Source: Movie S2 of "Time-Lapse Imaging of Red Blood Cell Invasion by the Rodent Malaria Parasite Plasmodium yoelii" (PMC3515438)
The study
The authors set up live imaging of blood-stage rodent malaria parasites (P. yoelii lines 17XL and 17X1.1) and compare how they interact with red blood cells with the human parasite P. falciparum.

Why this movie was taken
It is the example recording for the non-lethal line 17X1.1. Blood from an infected CBA mouse was diluted to 0.25% red cells in warm culture medium, put in a chamber slide and filmed within an hour of bleeding. It is a single panel of transmitted light (differential interference contrast, 60x oil objective, 37°C), with no fluorescent marker or colour and no drug treatment. Infected and uninfected red cells share the field; free parasites are called merozoites. Images were captured every 0.1 s, but the movie was edited and contains many repeated frames, so playback may not be even. A clock in seconds is printed in later frames (625.4 sec at the end); its zero point is not stated. No scale bar is visible in the first or last frame.

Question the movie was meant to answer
How do the parasites and the red blood cells look and behave over time, including their shape, movement and contacts?

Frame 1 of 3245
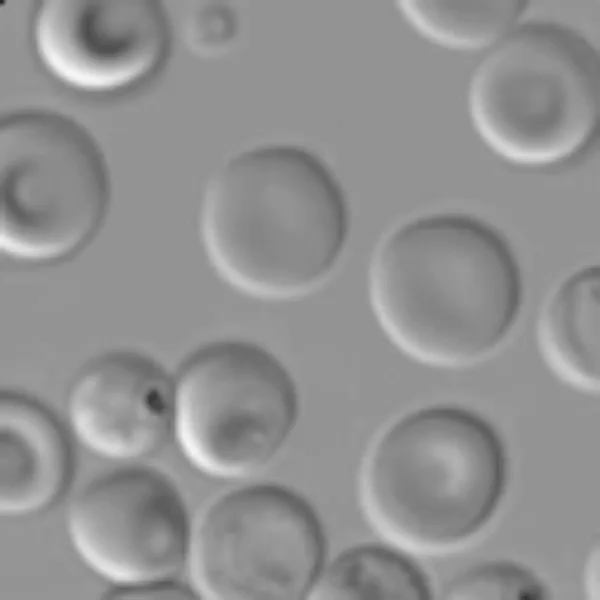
This is blood from an infected mouse, where *P. yoelii* alternates between growing inside red cells and briefly living outside them. In the known cycle, the parasite digests haemoglobin, packs the toxic haem into crystalline haemozoin and divides into a schizont; the schizont then ruptures, and its merozoites must attach to new red cells, reorient and enter using an actin-myosin motor. The recording asks how host cells and parasites change shape, move and touch through these steps in the non-lethal line, which in other work favours reticulocytes.

At the start, one cell in the cluster looks like a late schizont. It is small and nearly spherical, its interior is uneven, and its haemozoin is gathered into a single compact, dark clump near the edge, as expected once feeding is finishing; merozoites cannot be individually resolved, so its maturity is an inference. It presses against a larger red cell, whose dented, textured area could be a young parasite or simply membrane curvature. A second pigmented cell lies at the margin of the field. Most other cells are smooth discs or cups, probably uninfected. The host membrane around the schizont is still intact, and no release or invasion is evident. The small free body near the upper cells could be a merozoite, a platelet or a cell fragment.

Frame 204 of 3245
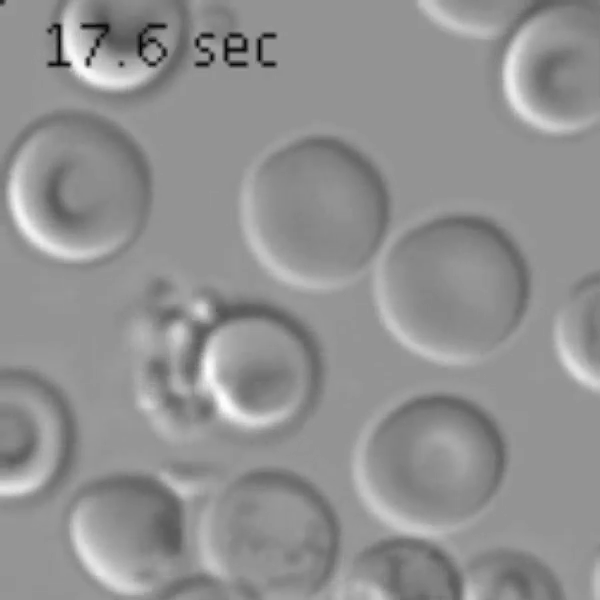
The schizont has ruptured, confirming the earlier inference that it was mature. Its pigment shifted position over the preceding seconds, through rolling or internal rearrangement, while the cell stayed rounded. The host cell is still intact in the last moment before the clock starts and is open by 0.8 s, so egress takes about a second or less and the clock zero marks it. A faint, wider outline surrounds the merozoites at about 2 s and is gone by 3.2 s, probably the emptied membrane swelling and collapsing. In *P. falciparum*, egress depends on the kinase PKG and the protease SUB1, which lead to breakdown of the vacuole and then the host membrane; a similar programme is likely here.

Rather than dispersing, the merozoites remain a loose cluster, and by 17.6 s several lie against the neighbouring red cell. Adhesion to that cell or to shared residual material could hold them there. The dark haemozoin stays beside them to about 12 s and is then no longer distinct, probably because it has moved out of focus or behind parasites. The contacted red cell looks rounder and slightly smaller, which may reflect deformation, tilting or a focus change. Contact is clear, but no merozoite has visibly entered.

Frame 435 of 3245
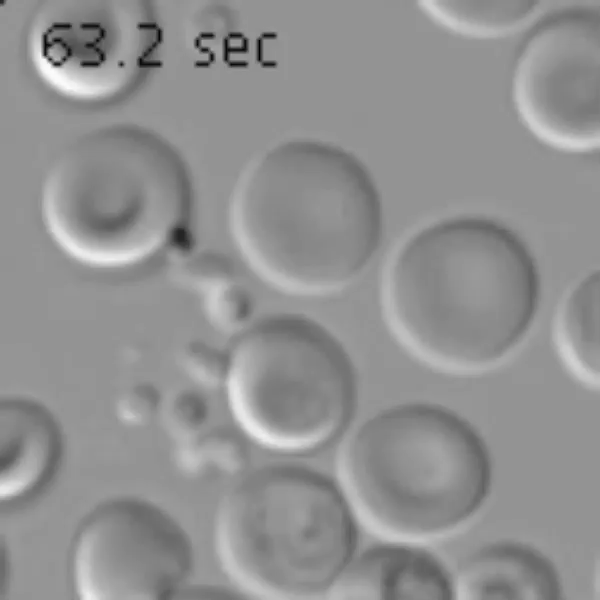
The merozoites have separated into free parasites, so whatever held them together after egress was temporary. By 24.8 s the cluster has broken into individual oval bodies, and by 63.2 s about seven lie spread between the neighbouring red cells. They shift and change orientation, probably through Brownian motion and flow, since merozoites are not known to swim. Some touch red cells, including the original neighbour, but none has visibly entered. Early contact is usually weak and reversible, before apical attachment.

Many parasites look elongated at first, and several look rounder by 63.2 s. This may be a real change in form after release, but a tumbling oval seen end-on would look the same.

The haemozoin reappears, so it had only been hidden. It drifts away from the merozoites and lodges against another red cell by about 49 s, as inert waste rather than an invader. The original neighbour broadens again, so its earlier compact look was reversible, through either tilt or relaxation.

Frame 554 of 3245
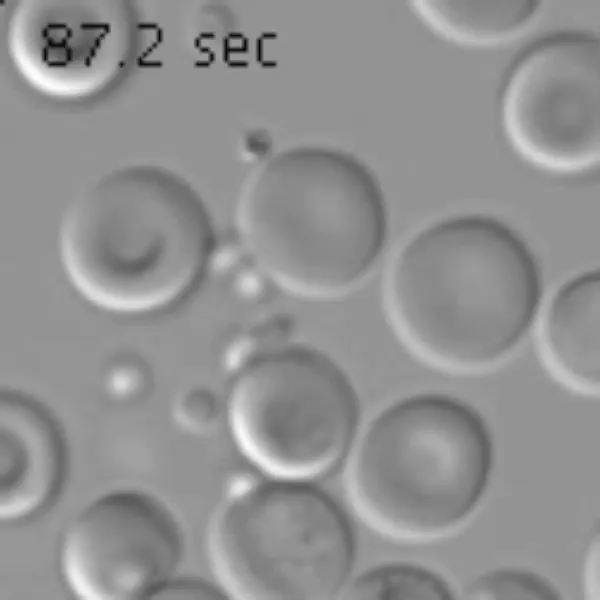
The merozoites are still searching rather than entering: they spread further and sample several red cells, but 87 s into the clock every contact looks superficial. Two have moved into the gap between the two upper red cells, two lie along the original neighbour's edge, and one sits where that neighbour meets the granular cell below. Two others remain free. The touched red cells keep smooth outlines, without the strong local deformation that often precedes *P. falciparum* entry, so firm apical engagement probably has not begun.

Merozoite shape remains mixed. The most isolated one stays mostly round through its movements, favouring real rounding, whereas one between the upper cells briefly shows an oval profile, so tumbling also contributes.

The haemozoin was only loosely held, correcting my "lodges": it bridges the upper two red cells, comes free by 80.0 s, then touches the second cell's far side. Because inert pigment travels and makes contacts too, merozoite movement and touching alone do not demonstrate active invasion.

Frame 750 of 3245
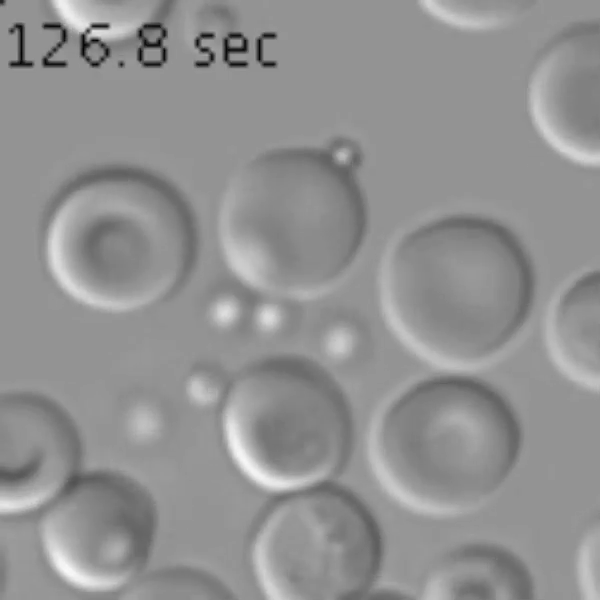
The merozoites remain in reversible contact with host cells, but one now holds on for about 20 s: it meets the edge of the second upper red cell at about 92 s, rides slightly over its face and back, and stays at the rim until about 112 s. It then drops away, and by 119.6 s merozoites lie free in the gap between the cells. The host outline stays smooth throughout, so surface binding probably failed to progress to apical attachment. *P. falciparum* merozoites lose invasive competence within minutes of release, although entry itself takes under a minute (PMC13212327); waiting longer here could reflect slower engagement, unsuitable mature host cells or declining competence.

At 126.8 s, one merozoite touches the original neighbour and at least four others look unattached. Most are round, strengthening the case for true rounding. The merozoite between the neighbour and the granular cell blurs and vanishes, probably leaving focus; entry cannot be inferred. A soft bright patch on the second cell could be a shallow dent or an out-of-focus merozoite.

The haemozoin travels around that cell and settles on its far shoulder, again showing passive contact.

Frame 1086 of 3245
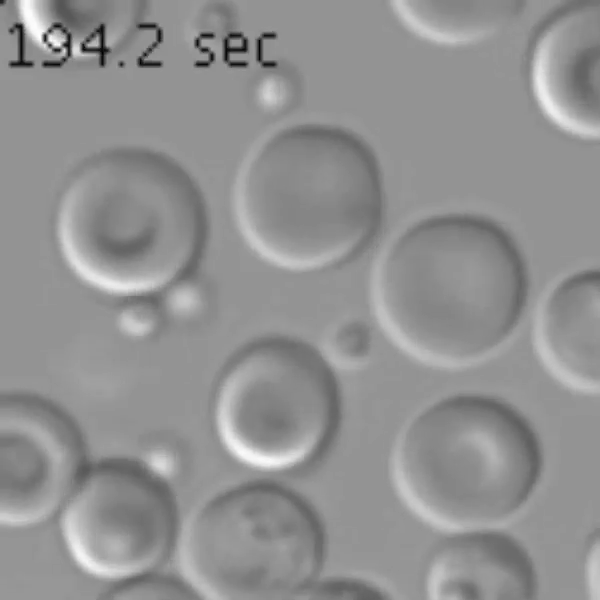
The merozoites are still making and breaking contacts, and more than three minutes into the clock none shows confirmed entry. The longest hold so far is on the first upper cell: one merozoite is back on its rim by about 162 s, after an earlier touch, and remains at 194.2 s, when a second lies beside it. The host keeps a rounded outline, so even contact lasting half a minute need not lead to apical attachment.

Another merozoite works along the rim of the second upper cell from about 134 s, moves onto its face by 155.6 s, reaches the opposite rim at 167.6 s and is free beyond it by 170.0 s. It crossed over the membrane, showing that overlap alone can mimic invasion. *Plasmodium* merozoites can glide on surfaces (PMC13212327), so this may be active; drift or rotation of the host could look similar.

The haemozoin leaves its shoulder contact by about 134 s and is later lost from focus, so "settles" was too strong. The original neighbour's textured area sharpens at 149.6 s and then softens into a shallow dimple, favouring membrane curvature seen during tilting, though an internal parasite remains possible. The granular cell, still showing dark internal structure, is probably infected.

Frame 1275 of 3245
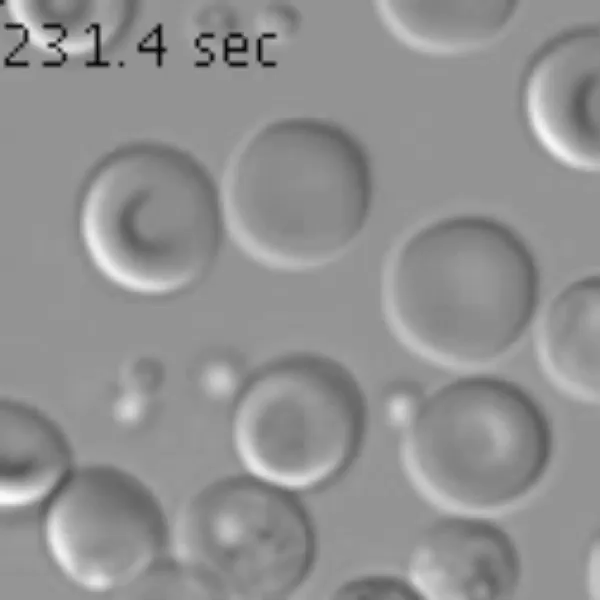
The merozoites now engage the original neighbour more closely, but the contact still appears to end without entry. Two parasites leave the first upper cell by 200.2 s, and by 206.2 s two bodies touch or overlap the neighbour's rim. One lies over its face at 213.4 s with a shadowed notch beside it, then at the rim at 219.4 s. This could be a brief local dent, as adhesion pulls the membrane around the parasite, or simply the optical edge of a merozoite lying on top.

By 225.4 s the body and notch are gone and the host looks smooth. A third free merozoite beside the cell at 231.4 s fits detachment better than invasion, although identity is uncertain because another parasite drifted into focus nearby. A tight junction would normally be irreversible, so probably none formed.

Elsewhere, one merozoite now touches the cell to the neighbour's right, while a bright body overlies the granular cell; whether it is outside or inside cannot be told.

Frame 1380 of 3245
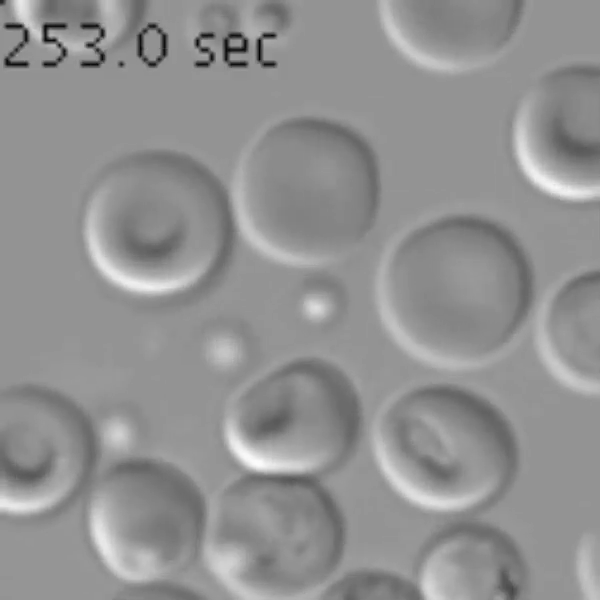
A merozoite has probably invaded the cell to the original neighbour's right, the first convincing candidate for entry. The parasite held to its rim until 235.0 s, sat in a notch at 238.6 s, moved further inward by 242.2 s, and lay wholly within the outline as a rounded body by 245.8 s. That steady inward passage over about 10 s fits a moving junction pulled by the actin-myosin motor while the host membrane forms the vacuole. The host then becomes oval with an elongated central fold, perhaps from its skeleton adjusting or the parasite changing shape; tilting could contribute. A merozoite sliding over the surface is not excluded. If it came from this schizont, it stayed competent for about four minutes, weakening my suggestion of declining competence.

The original neighbour is touched by two merozoites, but one leaves by 242.2 s and the other by 253.0 s. That cell ends dented and flattened on the contacted side, so deformation or tilting alone does not signify entry.

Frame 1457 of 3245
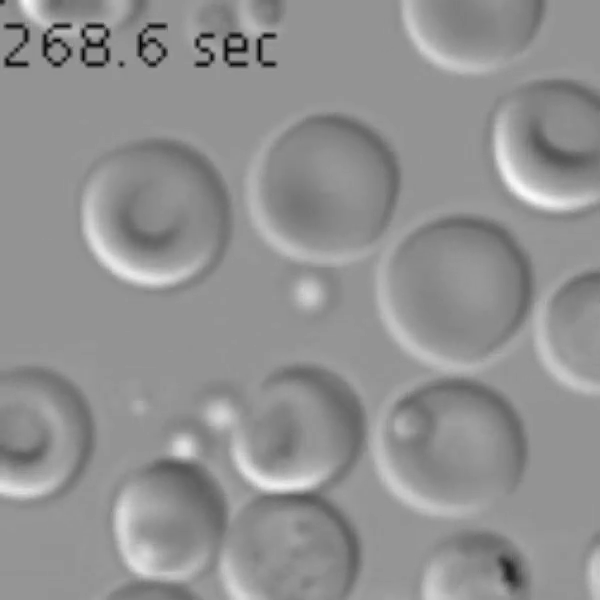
The invasion candidate now looks stronger: the cell to the original neighbour's right keeps a parasite-like body within its outline while its shape recovers. By 255.4 s the host has lost its elongated fold and broadened, and by 260.2 s the body appears distinctly round. It remains near one rim through 268.6 s as the host shifts, consistent with a newly internalised parasite in its vacuole. The host's transient distortion probably relaxed as its membrane skeleton recovered, although tilting and a parasite adhering over the face remain possible.

Another merozoite binds the small rounded cell beside the granular one by 255.4 s and travels with it through 268.6 s, so this is probably real adhesion, but no entry follows. A third touches the second upper cell for about five seconds, then detaches. The original neighbour's dent persists before another merozoite reaches it, so that parasite did not cause it. The body over the granular cell vanishes by 257.8 s, favouring passage over its surface.

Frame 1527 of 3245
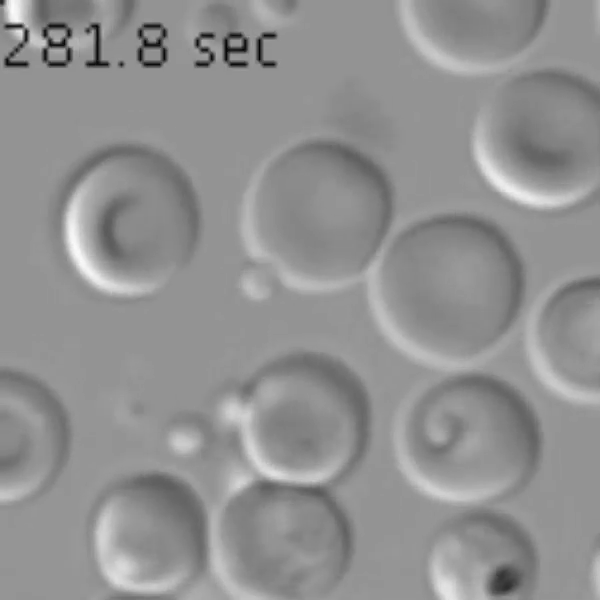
The possible new parasite is staying with its host: in the cell to the original neighbour's right, the body lies clearly inside the outline and by 281.8 s sits slightly deeper, its round profile now a curl. A young parasite changing shape in its vacuole would look like this, as in *P. falciparum*, where rings become mobile and irregular soon after entry. A fold in the tilting host membrane could add to it.

The original neighbour recovers a round outline by 271.0 s, so its dent was reversible. A merozoite then binds its rim from about 272.2 s and keeps a narrow contact for roughly 10 s, sturdier than most earlier touches, but it does not move inward. The merozoite on the small rounded cell lets go by about 272.2 s, so that adhesion was temporary. By 281.8 s a third meets an upper red cell, whose rim is slightly notched there, perhaps early deformation.

In the separate pigmented cell, the haemozoin shifts position while the cell stays intact, through rolling or internal movement.

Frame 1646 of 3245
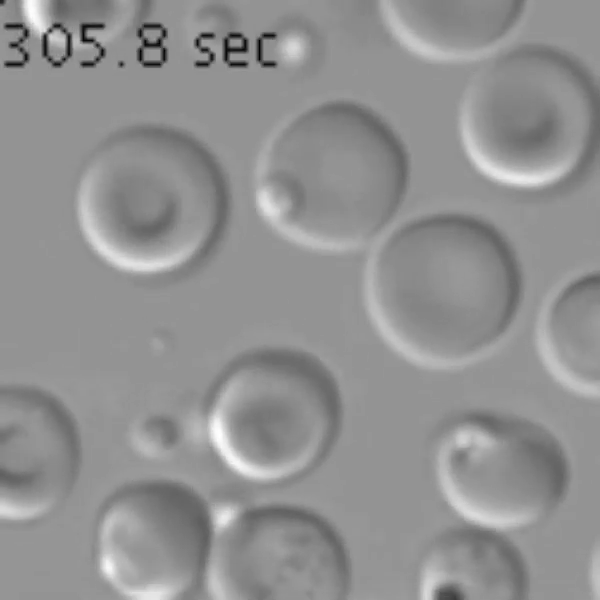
A second merozoite has probably invaded, this time in the upper red cell whose rim was notched at 281.8 s. The parasite sits in that notch at 286.6 s, is within the rim by 290.2 s and lies over the cell's interior by 293.8 s. This inward passage over roughly 10 s matches the first candidate and fits a motor-driven moving junction. The host distorts most afterwards: it narrows and folds toward the parasite by 298.6 s, then is nearly round at 305.8 s with a distinct round body still inside its outline. That repeated sequence strengthens both candidates, though tilting contributes.

The first candidate host folds again and becomes oval around its retained body, so its earlier recovery was not final; membrane-skeleton strain, a moving parasite or tilting could explain this.

The original neighbour's merozoite overlaps the rim at 290.2 s, but two bodies lie outside by 293.8 s and the rim stays smooth, so even sustained contact there probably failed to form a junction.

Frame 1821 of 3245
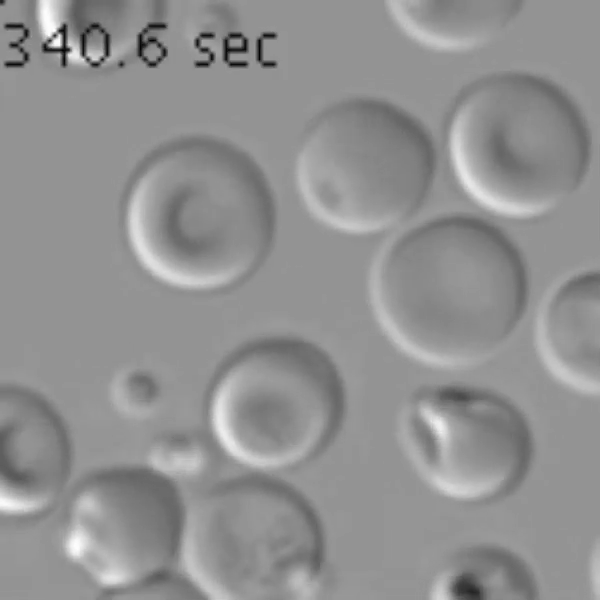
The two probable new hosts now diverge. The first, the cell to the original neighbour's right, buckles hard: by 311.8 s it has a deep fold, a pointed side and a small knob, and by 340.6 s it is rounder but still creased. In *P. falciparum*, hosts become spiky on average 31 to 38 s after entry is complete (PMC4344246); this deep fold, about a minute after apparent entry, might share that cause, though strain or the parasite could produce it. The knob is round, about merozoite-sized, and rises where the body had been, while no other merozoite is seen arriving there. It is therefore probably the same parasite bulging out or held in a pocket, rather than a second one.

The second host stays nearly round. Its parasite-like body bulges at the rim from about 306 to 321 s, which leaves external attachment possible, then lies inside the outline as a faint ring and dark spot by 334.6 to 340.6 s, favouring retention within the cell.

Merozoites keep touching and leaving the smooth original neighbour. A bright body stays on the small rounded cell from about 323.8 s, whose edge becomes uneven, without entry.

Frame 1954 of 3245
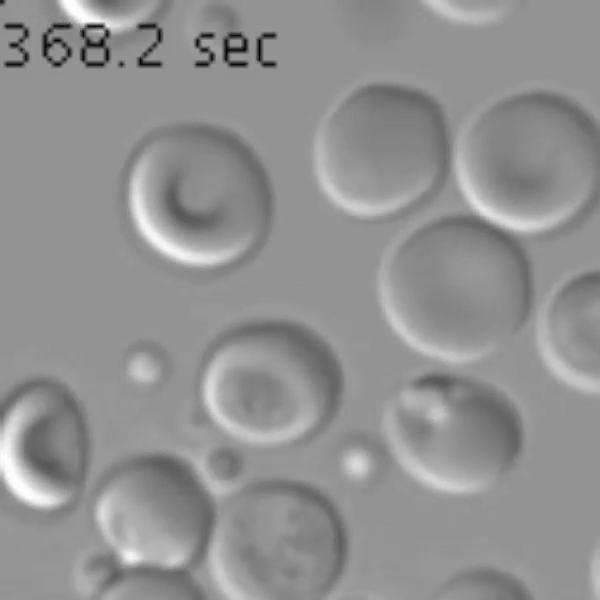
The two candidate infections now differ in how well they hold up. The first host partly recovers: its deep fold opens and the cell becomes a smoother oval by 353.8 s, with distortion confined to one end, where a bright spot and dark patch remain through 368.2 s. A lodged young parasite could strain the membrane there, though a residual crease or an attached merozoite could look similar. The second host's dark spot fades by about 350 s, leaving smooth contents and a slightly angular outline. The parasite may have left focus or flattened, so retention is no longer demonstrated.

The original neighbour flattens into an oval and shows small dark marks inside its dimple from 345.4 s. They persist through 368.2 s, reviving the possibility of an internal parasite, but no entry accompanied their appearance.

Elsewhere contacts still fail. The granular cell's rim body detaches by about 358 s and drifts free, while the paired merozoites separate. The body on the small rounded cell probably lets go too, as that cell's edge smooths.

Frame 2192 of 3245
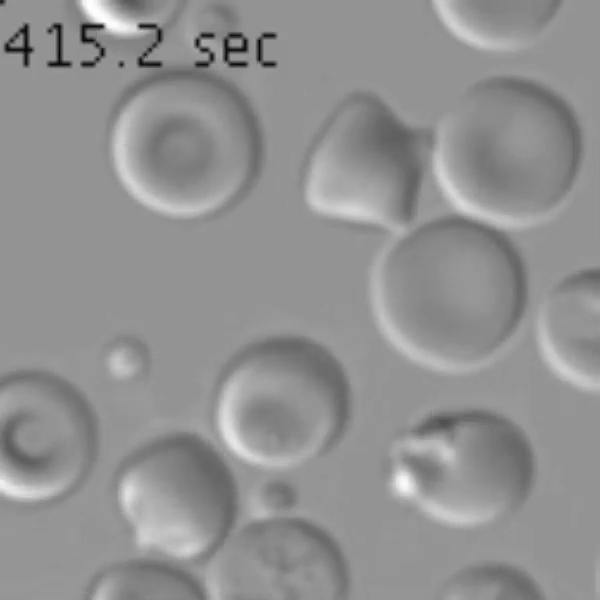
The second candidate host now undergoes a delayed collapse, strengthening the case that a parasite engaged it. Its rim is already indented at 391.2 s; within about 25 s it becomes concave and sharply angular, with points reaching toward both adjacent red cells. This begins about 100 s after the apparent entry, whereas the first host buckled after roughly a minute. In *P. falciparum*, crenation starts sooner, 20 to 60 s after entry, and may come from parasite lipids inserted in the host membrane; motor-blocked merozoites can trigger it without entering (PMC4344246). A similar response is plausible here, but it would not by itself prove invasion. Adhesion to its neighbours could also pull out the points. No parasite is distinct inside.

The first host puckers again at the same end while the rest stays smooth. From about 391 to 405 s a round, parasite-sized body rises from that fold, so the strain is probably centred on the same parasite. The separate bright knob at 415.2 s sits farther along the rim and is probably a free merozoite newly arrived from the nearby granular cell.

The original neighbour rounds up and its dark marks fade, weakening the idea of an internal parasite. The isolated merozoite only briefly touches a cup-shaped cell and remains free; the small rounded cell becomes lobed without visible entry.

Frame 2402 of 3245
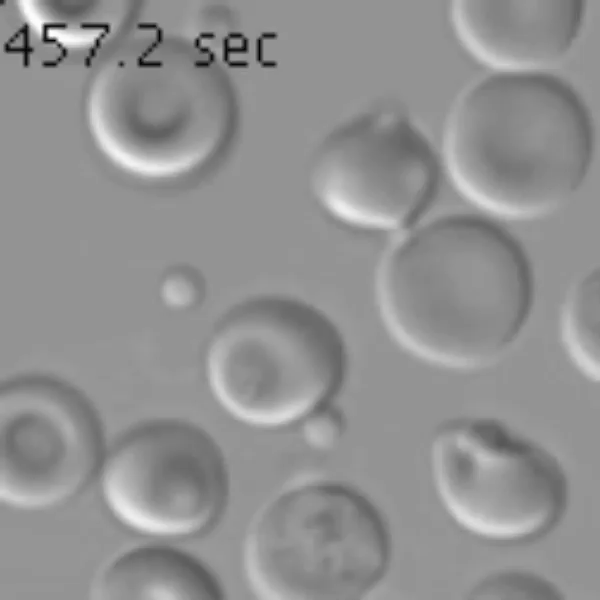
The original neighbour now holds a merozoite by firm but unproductive adhesion. The parasite from the gap above the granular cell binds its rim by 436.8 s and is still there at 457.2 s, about 20 s without moving inward. The rim is drawn slightly toward it by 450.0 s, and a narrow neck joins them at the end, so the bond bears load, yet apical engagement or a moving junction probably never formed.

The first host's bright knob comes free by 422.4 s, confirming an external merozoite. The host keeps folding at the same end without it, and from about 439 to 449 s a round, parasite-sized body again stands out from the fold. A persistent parasite, bulging from inside or held in a pocket, therefore explains the strain better than membrane damage alone.

The second host partly rounds up, losing its point toward one neighbour by 442.8 s but keeping a thin link to the other, which favours adhesion stretching a recovering membrane. Small knobs at its edge could be membrane projections or the parasite.

The small rounded cell loses its lobes by 436.8 s; the round feature over it at 457.2 s may be a dimple or a parasite, as no entry was seen.

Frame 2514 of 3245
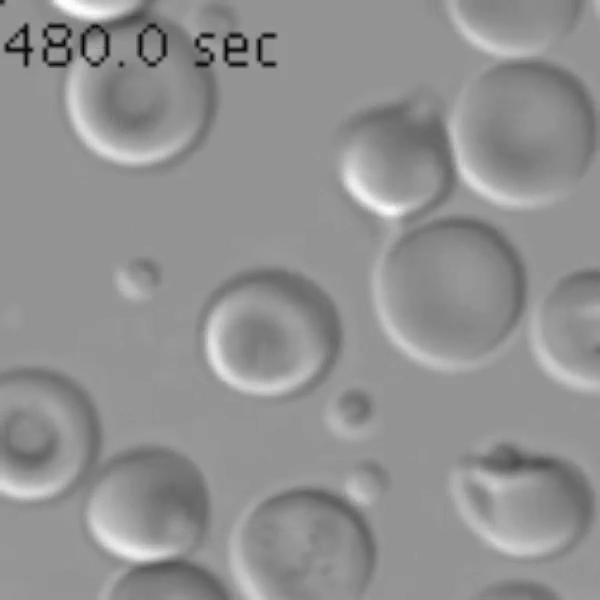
The original neighbour loses its firmly bound merozoite: the neck is gone by 460.8 s, the parasite stays free just beside it, and the host rounds up with a simple central dimple by 480.0 s. The bond could bear load yet remained reversible, as expected for adhesion without a tight junction.

Another merozoite crosses the granular cell. A bright body lies over its face at 460.8 and 464.4 s, reaches the rim by 469.2 s and is outside by 472.8 s, so it probably travelled over the surface rather than entering this already infected host.

The second host becomes nearly spherical but keeps one small knob and a thinning link to its neighbour, suggesting local membrane strain while the rest recovers. The first host stays folded at one end, where a dark lump persists; a retained parasite or lasting membrane damage could explain it.

In the small rounded cell, the round feature moves toward the rim and blurs, so a dimple, an attached parasite and an internal parasite all remain possible.

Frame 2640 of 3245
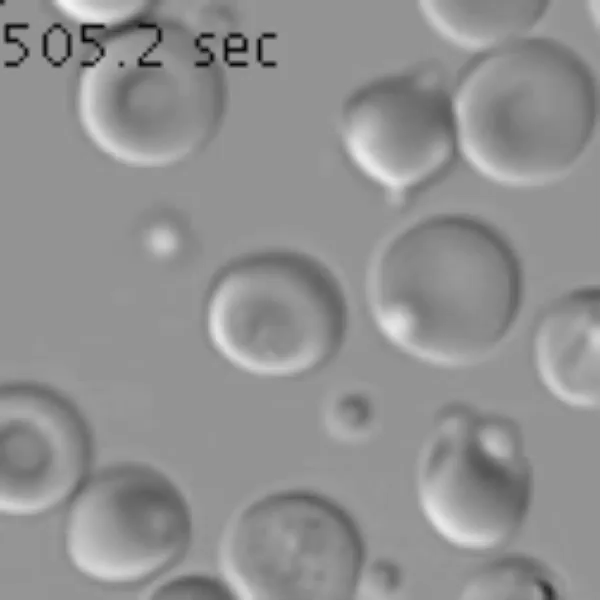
The first host again reveals its persistent lump as a round, parasite-sized body at the fold. As the cell turns, it protrudes as a distinct knob at 492.0 s, then by 505.2 s appears as an oval body cupped between two lobes of host membrane. This strengthens the case for a persistent parasite over membrane damage alone, but it could be an internal parasite bulging out or a merozoite held outside in a deep pocket, so complete entry is less secure than I suggested.

The second host's link to its neighbour breaks by about 488 s, yet a short stub and other points remain through 505.2 s. Tension from adhesion therefore cannot be the whole cause; a lasting change in the membrane skeleton, as in crenation, fits better.

A bright body, first faint at that neighbour's rim from about 487 to 494 s, moves across its face from about 497 s and reaches another part of the rim by 505 s. It is probably a merozoite travelling on the surface, by gliding or passive drift, and the cell shows no dent or fold as it passes. The small rounded cell's spot shifts but stays with the cell, favouring an attached or internal parasite, though a dimple is not excluded.

